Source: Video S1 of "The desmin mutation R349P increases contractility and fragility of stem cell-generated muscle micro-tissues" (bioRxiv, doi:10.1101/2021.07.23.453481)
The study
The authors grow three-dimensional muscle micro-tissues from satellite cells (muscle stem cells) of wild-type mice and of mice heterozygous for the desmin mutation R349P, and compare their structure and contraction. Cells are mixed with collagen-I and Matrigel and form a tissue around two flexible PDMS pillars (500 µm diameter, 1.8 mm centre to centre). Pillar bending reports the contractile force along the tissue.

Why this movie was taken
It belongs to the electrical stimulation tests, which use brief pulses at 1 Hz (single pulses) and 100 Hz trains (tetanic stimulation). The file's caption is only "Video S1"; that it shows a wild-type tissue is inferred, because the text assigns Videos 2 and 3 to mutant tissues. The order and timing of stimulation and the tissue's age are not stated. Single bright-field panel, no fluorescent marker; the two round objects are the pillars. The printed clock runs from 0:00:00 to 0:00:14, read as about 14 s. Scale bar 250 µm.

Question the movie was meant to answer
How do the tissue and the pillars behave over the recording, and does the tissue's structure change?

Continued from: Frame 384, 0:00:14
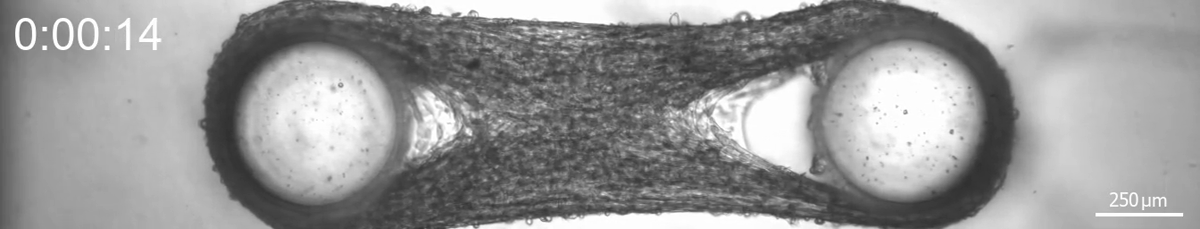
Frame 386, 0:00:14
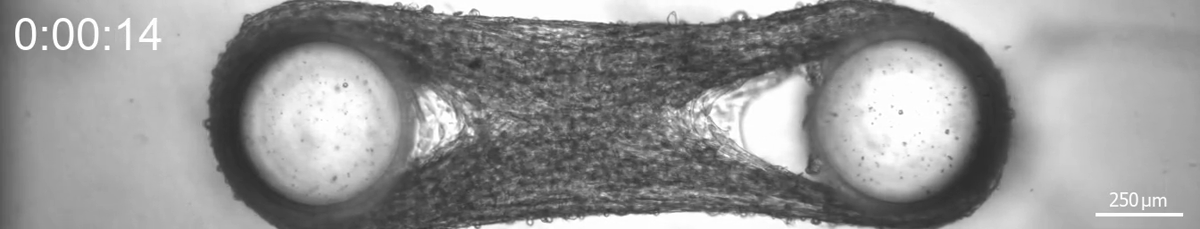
The muscle is now clearly in another twitch, confirming that the small inward shift seen before was its onset. The myotubes draw both pillars inward by about 14 to 15 µm each within two frame steps, probably under a tenth of a second. Roughly 10 µm comes in the first step and 4 µm in the second, so the rise is slowing, probably as cross-bridge force approaches the pillars' elastic resistance.

No relaxation is visible yet, so the peak may still lie ahead. The pull so far, about 16 µm from rest, is close to the two previous beats, and its onset about a second later by the coarse clock supports resumed 1 Hz pulses. It fits persistent depression after the tetanus, but an unfinished rise cannot show recovery or further weakening.

The tissue's middle stays nearly in place, and the striated body, pillar loops and gap-side strands take up the load without visible tearing or slippage, as in every earlier contraction.

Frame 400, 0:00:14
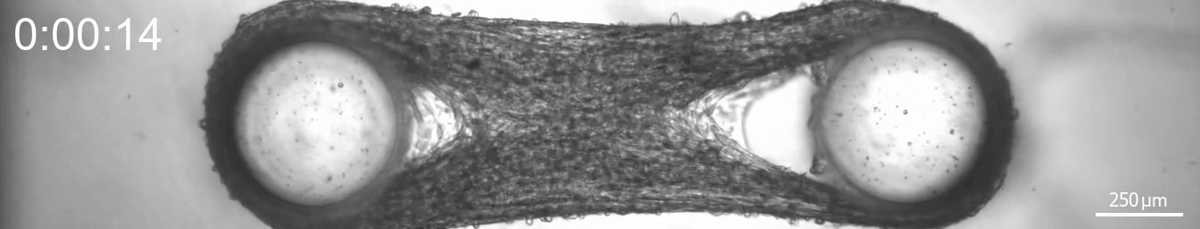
The muscle passes the peak of this twitch and relaxes toward rest. The pillars stay close to their innermost positions for only a frame or so, then spring apart by roughly 15 µm each. Nearly half of that return comes within about a tenth of a second, and the rest slows almost to a standstill. The recoil roughly matches the inward pull, so the previous frame had already caught the twitch near its peak. The pillars end about where they stood in the first view, which itself lay in the tail of a relaxation, a few micrometres inside full rest.

This post-tetanic beat, about 16 µm, again stays below the earlier twitches of about 25 µm. Pulls have grown slightly from beat to beat, but mainly because each starts from a more relaxed tissue; the peaks themselves hardly change, so clear recovery or potentiation is not yet visible. Depression therefore probably persists, although weaker stimulation is not excluded. The fall remains quicker than before the tetanus, so calcium re-uptake and cross-bridge detachment still seem effective; reduced calcium release or fewer responding myotubes could explain the smaller pull.

The striated body, pillar loops and gap-side strands return to their resting arrangement, so the tissue's deformation remains reversible at this resolution.

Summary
Satellite-cell progeny have built a miniature muscle whose aligned myotubes pull on two elastic pillars. Excitation releases calcium and myosin draws the pillars together. As force falls, the bent pillars re-stretch the tissue.

The recording opens in what looks like the tail of an earlier twitch. From 0:00:00 to about 0:00:05, the muscle gave five twitches about a second apart. Each moved each pillar inward by about 25 µm, almost identically, and the first four relaxed fully. A new activation then caught the fifth before rest, and the pillars settled about 43 µm inward. This contraction lasted about five and a half seconds, until about halfway between 0:00:10 and 0:00:11, and lost only about 3 µm, as expected of a fused tetanus. Prompt release argues against a contracture. Four smaller twitches of 13 to 17 µm followed, from 0:00:11 to 0:00:14.

The likeliest protocol is 1 Hz pulses, a 100 Hz train, then 1 Hz again, though no stimulus marker confirms it. Calcium handling and cross-bridge behaviour are inferred.

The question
The movie answers the behaviour part clearly. Both pillars bend inward together by nearly equal amounts and recover. The bend is slight in the onset frame at 0:00:02 and greatest at 0:00:06, during the plateau. At the end, at 0:00:14, they stand within about a micrometre of the first frame. Just before the last twitch, each pillar was 1 to 1.5 µm short of its pre-tetanus rest, a small residual shortening that was still shrinking.

It answers the structural part only partly. The tissue shortens by about 3% in a twitch and 5% in the tetanus, and its gaps change shape under load. The striated body, pillar loops and gap-side strands stay continuous and return to nearly their starting arrangement. No tear or slippage is visible; a changing shade on one arm is a drifting shadow that also crosses the background. Bright field cannot exclude sarcomere, membrane or desmin damage. The movie alone does not identify the genotype, and it allows no comparison with mutant tissue.

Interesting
First, twitches were about 35 to 40% smaller after the tetanus once the tissue had settled, and also briefer: the fall to half of the peak took about 0.14 s instead of 0.2 s. Less calcium release per pulse would explain both; less responsive myofilaments or fewer recruited myotubes are alternatives. Slow motor units of rat soleus also show weaker twitches after a tetanus [PMC10847422]. The change repeated over every beat, so I am fairly sure of it, but not of its cause. Log the pulses, image calcium with force, and follow recovery over minutes.

Second, the tetanus bent the pillars only about 1.7 times as far as a twitch. If deflection tracks force, a single pulse already develops much of the available force, perhaps because calcium clears slowly in immature myotubes. C2C12 myotubes on cantilevers gave a similar ratio, about 1.9 [PMC9126583]. I am fairly sure of the ratio and unsure of the cause. Measure force against frequency, and repeat with SERCA partly inhibited.

Third, the gap beside one pillar is open while the other is crossed by strands, yet both pillars move similarly and the body shortens fairly evenly between them. Load probably runs mainly through the outer loops, but equal end forces are expected in any case, so this is a guess. Stain myotubes and collagen, then cut the strands and remeasure force and strain.

